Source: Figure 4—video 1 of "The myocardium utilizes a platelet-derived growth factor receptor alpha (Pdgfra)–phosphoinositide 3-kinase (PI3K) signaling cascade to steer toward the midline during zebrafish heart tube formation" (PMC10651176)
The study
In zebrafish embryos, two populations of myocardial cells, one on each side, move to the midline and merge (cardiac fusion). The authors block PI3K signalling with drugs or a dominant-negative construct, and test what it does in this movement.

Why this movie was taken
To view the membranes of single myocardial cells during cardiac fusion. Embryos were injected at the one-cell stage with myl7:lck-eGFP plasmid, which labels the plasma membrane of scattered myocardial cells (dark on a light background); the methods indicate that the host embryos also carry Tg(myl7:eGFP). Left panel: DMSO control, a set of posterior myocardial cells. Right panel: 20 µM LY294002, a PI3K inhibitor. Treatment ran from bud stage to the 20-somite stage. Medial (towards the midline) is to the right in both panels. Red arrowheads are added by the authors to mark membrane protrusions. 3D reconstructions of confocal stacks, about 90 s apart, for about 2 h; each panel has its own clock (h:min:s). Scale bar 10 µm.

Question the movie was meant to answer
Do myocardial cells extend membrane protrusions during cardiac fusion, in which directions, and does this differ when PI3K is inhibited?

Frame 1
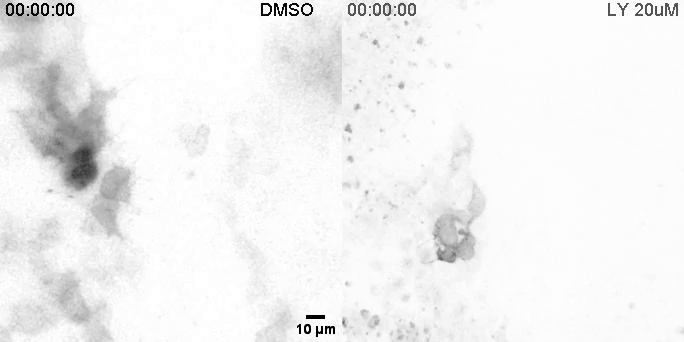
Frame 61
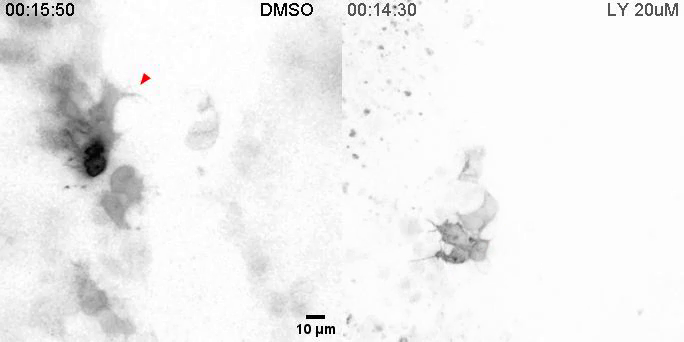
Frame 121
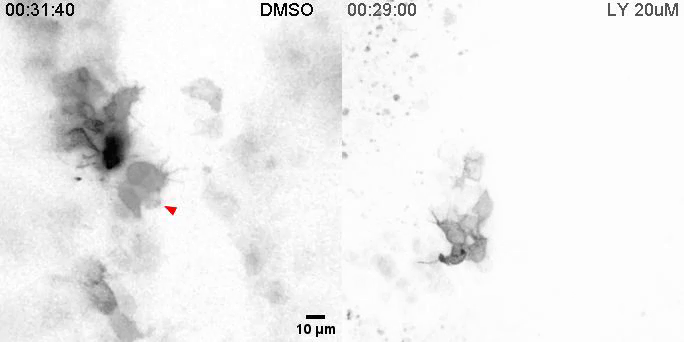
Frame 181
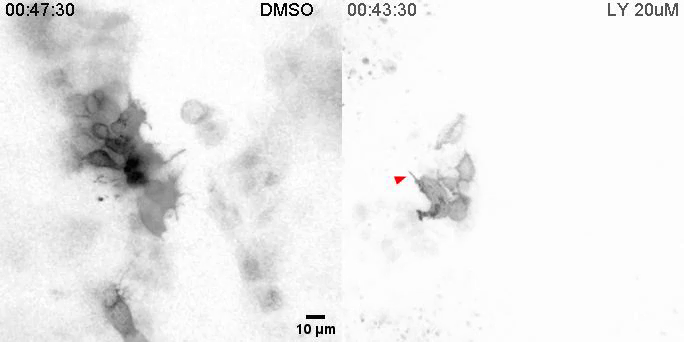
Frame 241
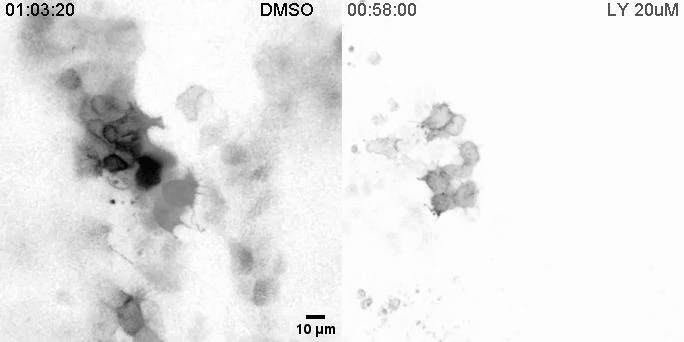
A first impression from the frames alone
A faint midline cell constantly changes shape and does not join the medial movement. A weakly labelled body sits alone in the gap from the first frame. It is rounded, crescent-like, folded, bilobed or elongated within minutes, and sometimes appears as two bodies (about 46 min, 01:40). Its mediolateral position hardly changes while the cluster approaches, but it drifts anteriorly by roughly 15 to 20 µm by about 01:32. This amoeboid behaviour is unlike the sheet cells. It may be an endocardial precursor, a primitive myeloid cell or a loose myocardial cell with weak or leaky reporter. The notes do not discuss it.

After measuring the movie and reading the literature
Restless pale cell pair in the forming heart
In one untreated-control zebrafish embryo, a faintly glowing body in the gap where the heart will form folds and changes shape for two hours and proves to be two bodies, probably cells, one of which ends up beside the arriving heart-muscle cells while the other stays in the central hole.

What these cells are cannot be tested here: no endothelial, myeloid or depth information exists in the file. What follows is one body or pair in one DMSO embryo.

When the two myocardial sheets close on the zebrafish midline, endocardial precursors are already there, and some myeloid cells wander nearby (PMC9148566; PMC10560569). In this space the first reader noticed a faint, constantly reshaping body. The pixels bear this out. It has coherent folds and edges and turns from cup to S-shape to bilobed within minutes. After 8 intervals (12.7 min) its aligned self-correlation is 0.57, against 0.91 for two of two labelled neighbours and 0.80-0.88 when those are dimmed and made noisy. Debris or a changing optical section is very unlikely.

Two corrections. From about 28 minutes it appears as two bodies, 11-23 µm apart, often bridged, and parted at 98 minutes; division or unfolding of two cells cannot be told apart. And 'does not join' holds for one of two. The pair keeps its mediolateral place for about 90 minutes, with a net anterior shift near 17 µm that is uneven and includes a field shift. Then the brighter cell's end overlaps a branched myocardial protrusion (98-109 min) and it finishes against the cluster's front. Measurements limit this: the two could not be separated before 97 minutes, and afterwards the brighter cell moved posteriorly and then slightly medially, so the cluster largely came to it. Contact is seen in projection only.

Isolated faint midline cells occur in two of three other movies, one DMSO and one LY, both in stable myl7:eGFP embryos; the third cannot test it. In the DMSO one, a cell stretches to the opposite sheet and is lost as a separate signal by 41 minutes; uptake is not proven, since edge brightness barely rises. The LY panel of the present movie shows none in 80 time points, but its display is clipped there. The fixed ring in Fig 1A' shows no obvious lumen cell.

The best reading is weakly labelled endocardial precursors (45%), from place, form and pairing. Against it, myl7 and endocardial domains are described as separate, and the brighter cell doubles its signal, as nearby myl7-labelled tissue does, which favours a loose myocardial cell (27%). Myeloid identity (22%) fits shape better than confinement.

The source-paper passages and figures I read do not discuss these cells, though Fig 3C shows a spot in the gap. It is a modest new case of known midline cells. 3D imaging with kdrl and spi1b reporters would decide.

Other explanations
Loose myocardial cell(s), about 27%. For: myl7 reporter; A brightens and ends at the sheet; 1 of 1 faint cell in Fig 3 DMSO moves to the opposite sheet. Against: dim, outside the sheet, B never joins.
Primitive myeloid cell(s), about 22%. For: amoeboid shape; a few likely myeloid cells are noted in time-lapse of an endocardial line. Against: median combined-centroid step about 0.9 µm/min (biased low by averaging two lobes), little mediolateral displacement for 90 min, repeated pairing. A fast phase of A before 97 min cannot be excluded, as separation failed.
One cell dividing near 28 min, as an add-on to any of these, about 15%: two lobes appear, but no clear rounding, and a second faint lobe is hinted at earlier.
Debris or autofluorescence, under 3%: coherent folds, bridging and independent movement.
Changing optical section, under 3% for the whole effect: 3D reconstruction, and controls stable; z movement may explain B's fading.

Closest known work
Nearest: PMC9148566 (opened, passages): endocardial progenitors at the midline by 15 s, medial and rostral to myl7 cells, forming the core of the disc; a few likely myeloid cells in time-lapse. Same place and stage. What is left as new: a myl7-reporter-labelled pair there, its minute-scale folding, and one of two overlapping a myocardial protrusion, in one embryo.
PMC10560569 (opened, passages): myocardial cells move in angular directions toward endocardial cells already at the midline; no myl7-labelled midline cell in passages read.
PMC5298878 (opened, passages): cardiomyocyte tracks and fli1a midline endocardial precursors; no such myl7-labelled cell in passages read.
PMC5374395 (opened, passages): endocardial migration to the midline in pdgfra mutants.
PMC8147271 (opened, passages): review of endocardium reaching the midline.
PMC5400512 (search abstract only): Nkx2.5-lineage angioblasts in bird and mouse; a distant precedent for a cardiac gene in endocardial or blood precursors.

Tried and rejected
Whole-movie thresholding failed on several frames and after 92 min; hand boxes were used for the lobes. Watershed separation of A and B failed at 88-95 min, with all pixels assigned to one lobe, so its speeds there are discarded. Steady anterior drift rejected because of the field shift. LY-panel absence rejected as evidence because the display is clipped. Low signal tested and rejected as cause of the shape change. Frame duplication accounted for (6 copies per time point). Literature searches on etv2/etsrp and primitive myeloid cells gave no closer match.

